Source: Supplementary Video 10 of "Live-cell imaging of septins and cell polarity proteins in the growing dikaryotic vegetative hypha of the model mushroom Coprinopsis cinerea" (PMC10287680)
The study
The authors tag septins, cell polarity proteins, actin and nuclear markers with fluorescent proteins and film them in living dikaryotic hyphae (two nuclei per cell) of this mushroom, to describe tip growth, clamp cell formation, nuclear division and septation.

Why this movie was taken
It follows the two nuclei of a hyphal cell through conjugate nuclear division, together with a tagged Sumo protein (a small protein that cells attach to other proteins). Strain Dik#24 expresses histone H1-EGFP (CcH1-EGFP, green, marks the nuclei) and mCherry-CcSumo2 (red); untagged native proteins are also present. Three stacked panels show the same field: merge (top), green (middle), red (bottom). Fluorescence microscope (Nikon E600) with automated filter changes. The meaning of the yellow arrowhead, the scale bar length and the frame interval are not stated; no clock is printed.

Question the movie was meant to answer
How do the two nuclei behave during division, and where is tagged CcSumo2 relative to histone H1 over time?

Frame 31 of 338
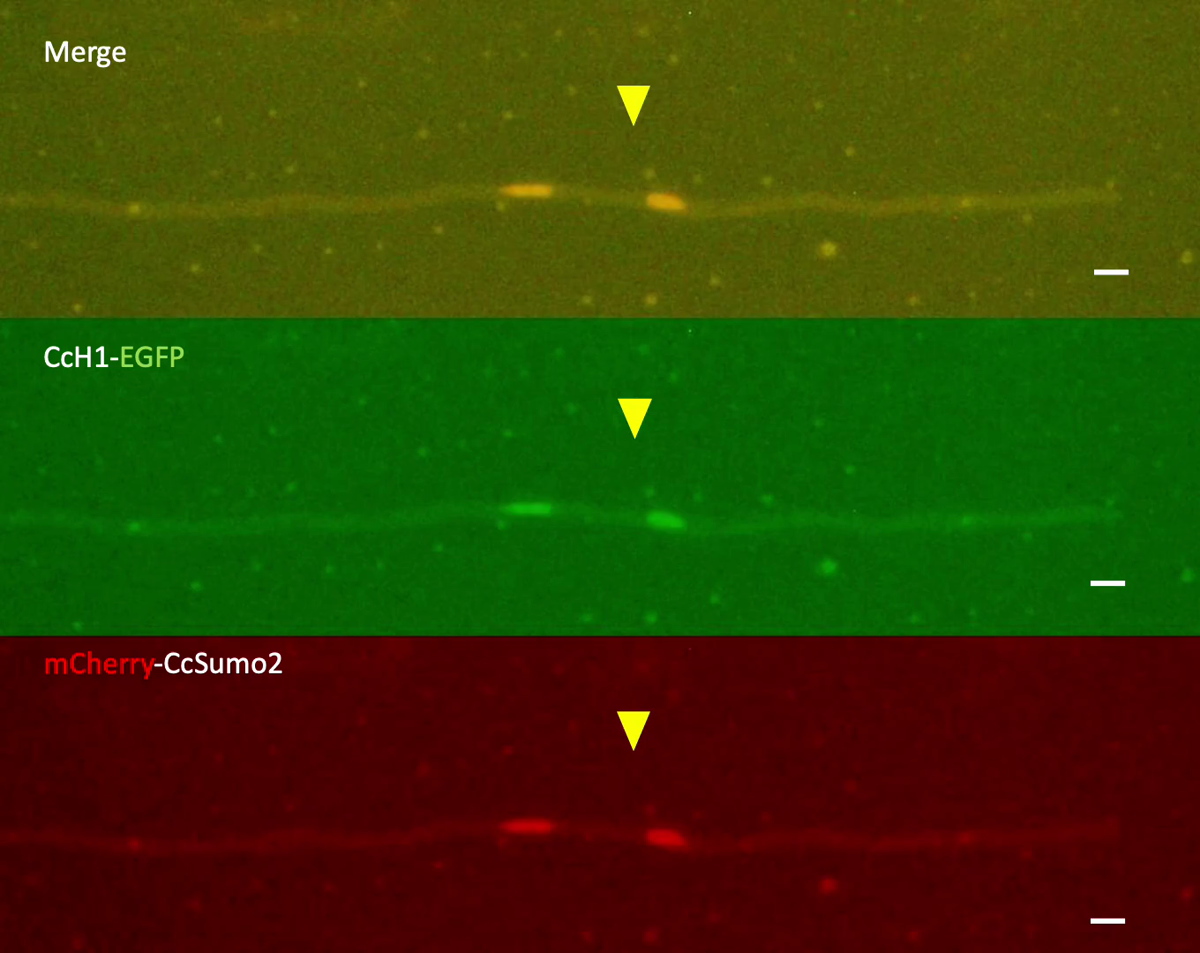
This is a dikaryotic hypha of Coprinopsis cinerea, whose cells each carry two unfused nuclei, one from each mating partner. In known dikaryon biology, the tip cell extends while the pair travels behind the apex. The nuclei then divide together, one in the main axis and one associated with a side outgrowth, the clamp cell. Septa and clamp fusion then give each daughter cell one nucleus of each type. CcH1-EGFP reports chromatin, while mCherry-CcSumo2 reports tagged SUMO, both free and attached to other proteins. The experiment asks whether SUMO stays with chromatin once mitosis reorganises the nucleus. The movie's title card gives one image per minute over 1.5 hours and a 10 µm scale bar.

The pair is probably still in interphase or approaching division. Two compact, elongated nuclei lie along the hyphal axis about 40 µm apart, the front one more than 130 µm behind the tip, and no clamp outgrowth is evident. Their stretched shape is typical of nuclei in narrow, growing hyphae. CcSumo2 is concentrated in both nuclei and matches the H1 outline, with only weak signal in the cytoplasm, consistent with import and retention on nuclear proteins. Background specks also appear in both channels, so some spectral overlap cannot be excluded until the two signals separate. The title card says the arrowhead indicates where the clamp cell emerges, although nothing has emerged there yet.

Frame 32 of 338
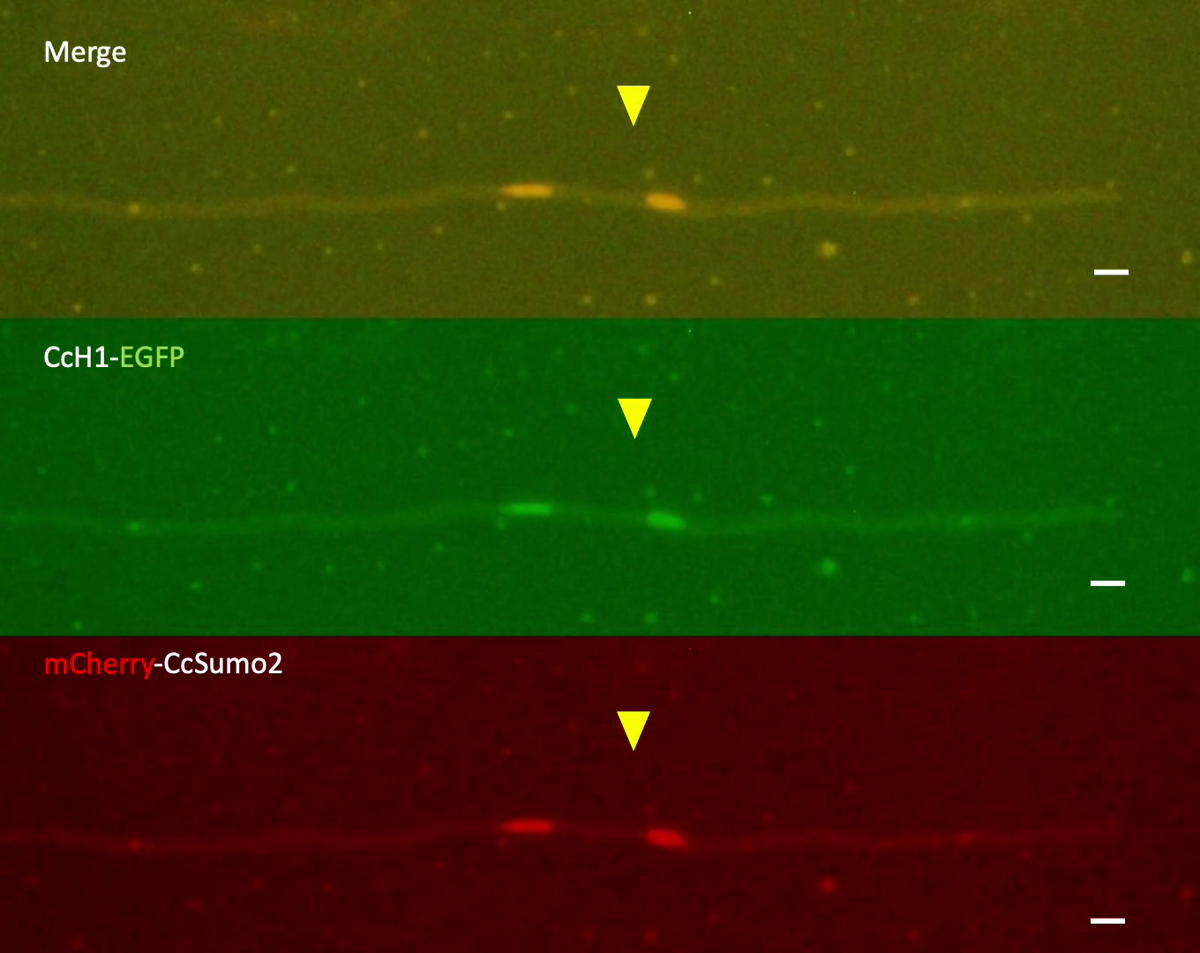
The nuclear pair has not visibly changed over this single frame step. Both nuclei keep their elongated shape, their spacing and their place in the hypha, and CcSumo2 still fills the same outline as histone H1 in each. The slight drop in background affects the surrounding medium as well as the hypha, so it reflects imaging rather than a loss of either protein.

That stability argues only that neither nucleus is condensing, dividing or being moved fast enough to register in one interval. It also fits nuclei that still retain their SUMO pool, as expected while the nuclear compartment remains able to import and hold it. No clamp bulge has appeared beside the pair, so the cell shows no outward sign of committing to division yet. Whether the two nuclei are in step cannot be judged until one of them changes.

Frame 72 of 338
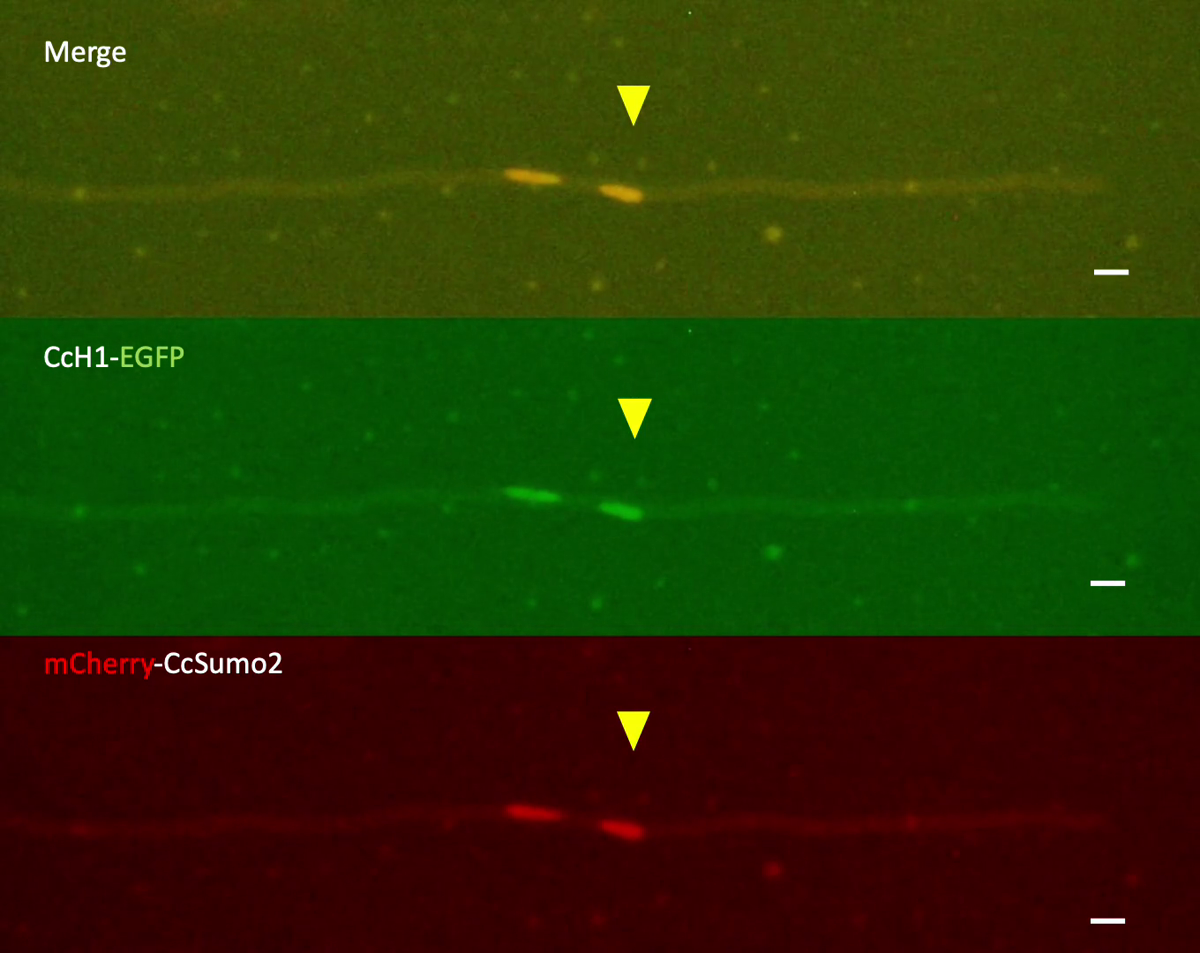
The rear nucleus is catching up with its partner, probably pairing ahead of conjugate division. Measured against the stationary specks outside the hypha, because the field was recentred during this interval, the rear nucleus moves forward about 17 µm, slowly at first and then faster. The front nucleus advances only about 3 µm, and the distance between them falls by roughly a third. The tip extends about 10 µm meanwhile, so the front nucleus drops further behind the apex instead of keeping pace. Cytoplasm simply flowing forward should carry both nuclei, so the unequal movement suggests each is handled separately. In other filamentous fungi, microtubules and dynein do this work, but neither is labelled here.

CcSumo2 stays within the H1 outline of both nuclei, so transport proceeds without visible loss of the nuclear SUMO pool. No clamp bulge is evident, nor clear condensation. The arrowhead for the future clamp did not shift with the specimen, so until the field stops moving it marks that site only roughly.

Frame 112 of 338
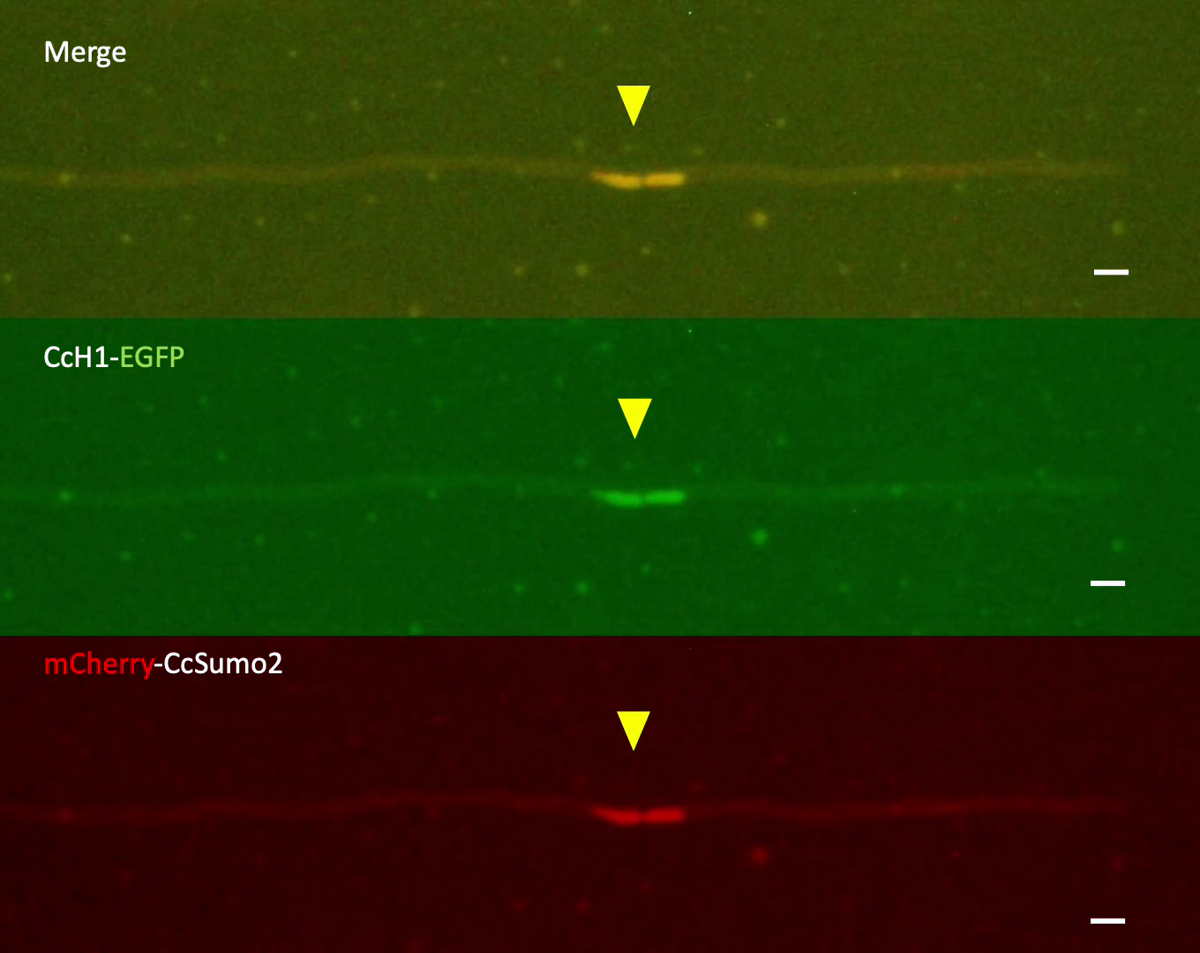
The two nuclei have come together end to end, completing the close pairing expected before conjugate division. Relative to the immobile specks outside the hypha, both now travel forward. The front nucleus advances fairly steadily by about 20 µm in twelve minutes while the tip extends about 10 µm, so it is now gaining on the apex instead of falling behind. The rear nucleus goes farther, about 31 µm, in two bursts separated by slower movement, and closes the gap until only a slight notch divides the two H1 signals. Bursts by one nucleus alone again fit active pulling, probably by microtubule motors, rather than shared cytoplasmic flow.

The notch shows that the chromatin masses remain distinct, as expected in a dikaryon, where paired nuclei do not fuse, although their envelopes cannot be resolved here. The pair has met beside the arrowhead, where the clamp is due to emerge. CcSumo2 still fills both H1 outlines, so pairing involves no visible release of the nuclear SUMO pool. With no clear condensation or clamp bulge, mitosis has probably not yet begun.

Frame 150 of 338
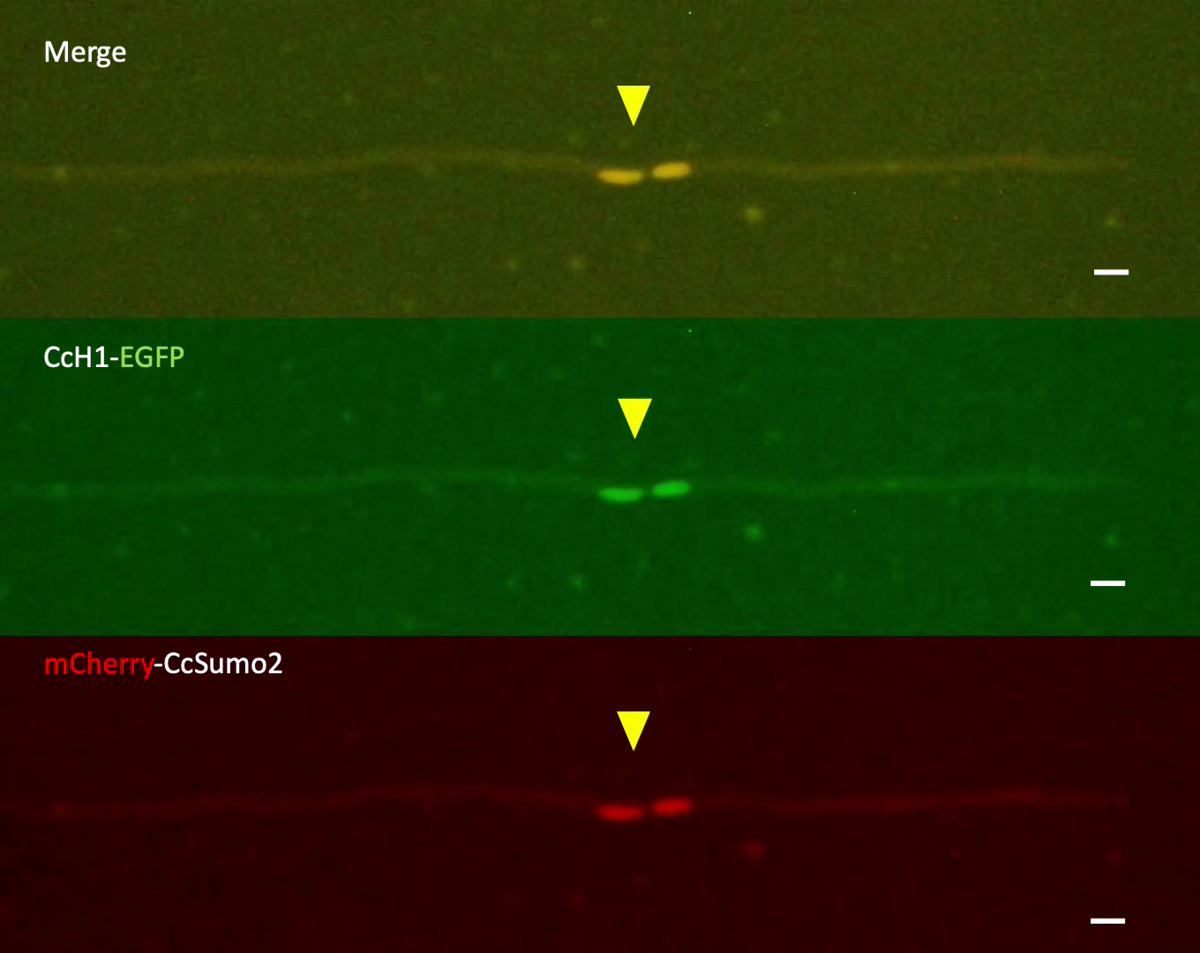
The paired nuclei have largely stopped travelling and now hold position beside the arrowhead, the labelled site of clamp emergence, probably where they will divide. Relative to the fixed specks outside the hypha, both advance a little early on, then show little further net movement. The rear nucleus draws in its tapered tail and becomes a shorter oval, as expected when pulling on it relaxes, although early chromatin condensation could contribute.

The nuclei then part slightly, nearly touch and part again, so close pairing seems to be a loose, adjustable association. The front nucleus also tilts and sits toward the opposite side of the hypha from its partner. This could be early positioning for a clamp, but no bulge is visible and crowding in a narrow tube would also explain it.

CcSumo2 still matches H1 in both nuclei and is absent from the gap between them, with no sign of mitotic release. Settling at the clamp site before any bulge shows suggests that nuclear position and clamp site are matched early, though the movie cannot say which sets the other.

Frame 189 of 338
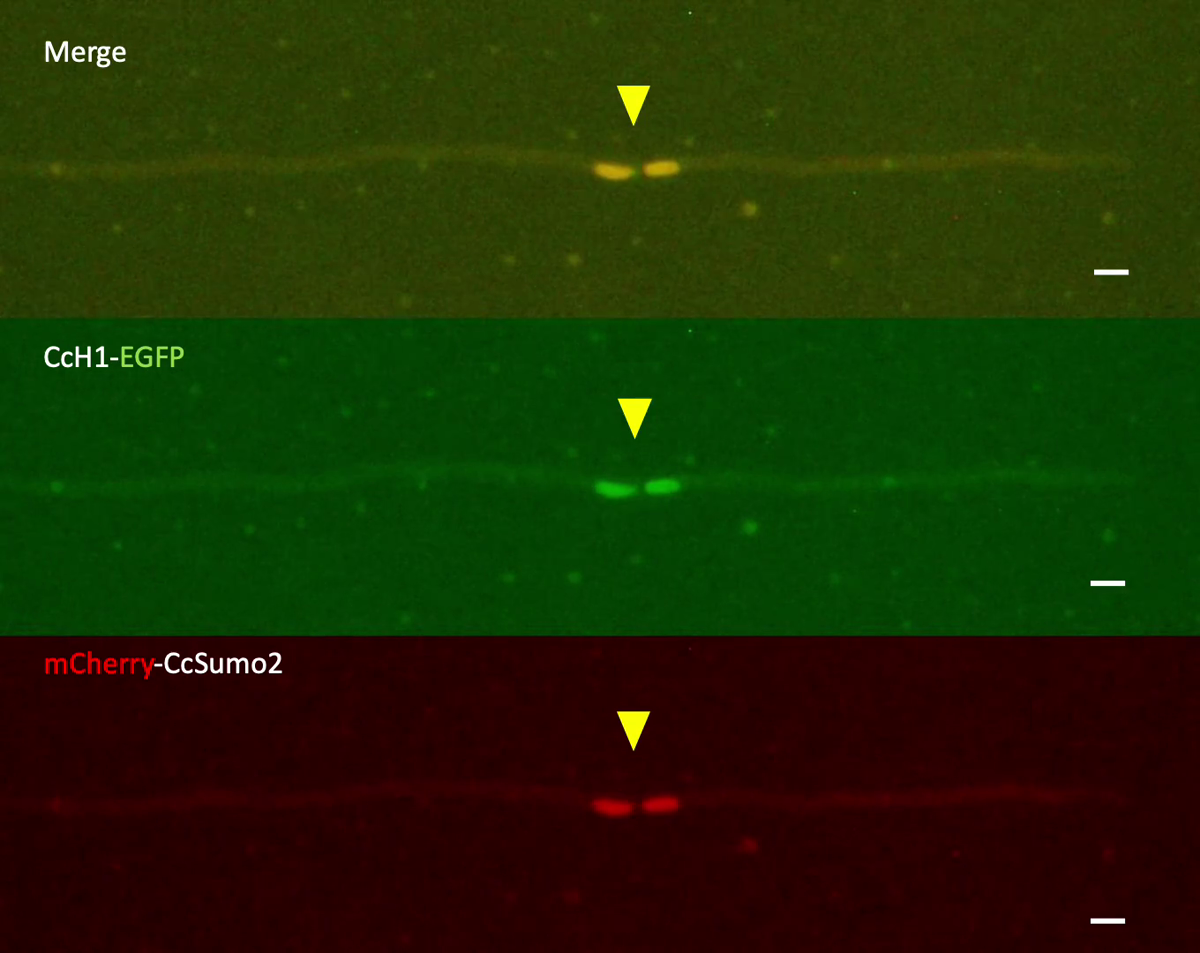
The nuclear pair is holding station beside the arrowhead and still looks pre-mitotic, with its two members making small, separate adjustments. Relative to the fixed specks outside the hypha, the nuclei first draw apart, then come back until their H1 signals almost touch, and finally part again. The pair makes little net progress. This back-and-forth fits weak, opposing forces on each nucleus, probably from microtubules and their motors, though passive jostling in the cytoplasm could add to it.

The front nucleus now lies flatter and closer to its partner's line along the hypha. Its earlier tilt was therefore reversible, which weakens my suggestion that it was being positioned for a clamp. No bulge is visible beside the pair.

CcSumo2 continues to fill both H1 outlines, so there is no sign that the nuclei have released their SUMO pool. The apex shows no clear advance, possibly because growth has slowed, but its signal is too faint to be sure.

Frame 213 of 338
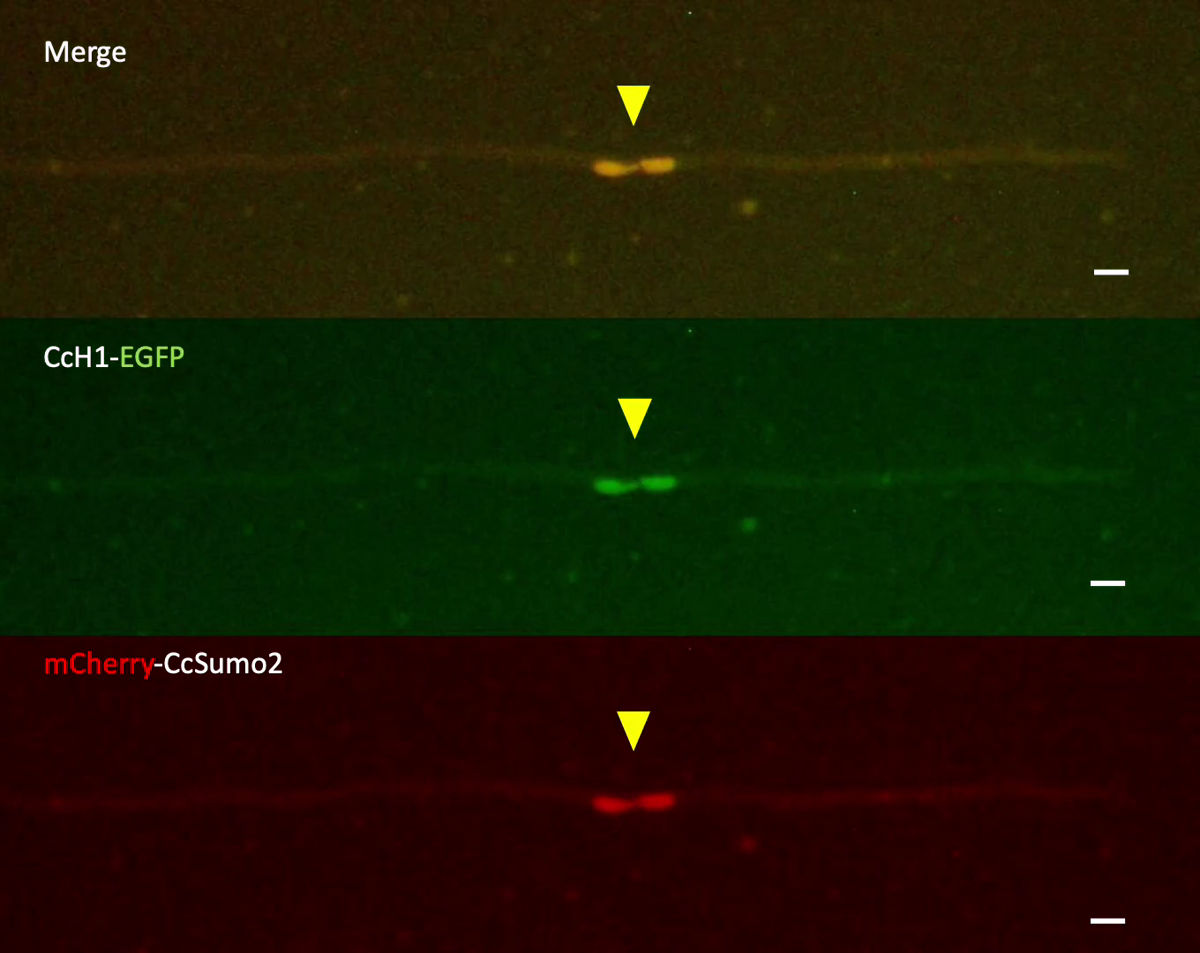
The nuclear pair is still waiting beside the arrowhead with no visible start of mitosis. Against the fixed specks outside the hypha, neither nucleus makes clear net progress. The gap between them narrows, reopens and narrows again, continuing the loose association seen earlier. By the end, the rear nucleus has a short taper pointing at its partner, and the two almost touch. A local pull on that end, probably through microtubules at its spindle pole body, could draw out such a point, but a passive change of shape or a tilt in focus would look similar.

The taper appears in both H1 and CcSumo2, so the SUMO pool follows the deforming nucleus rather than escaping from it. The fluctuating H1 background also affects the medium and is not protein release. The fluorescent end of the hypha again shows no measurable advance. Extension may have stopped, but a tip that grows down into the agarose, as in another hypha of this study, would also leave a fixed fluorescent end. No clamp bulge has appeared.

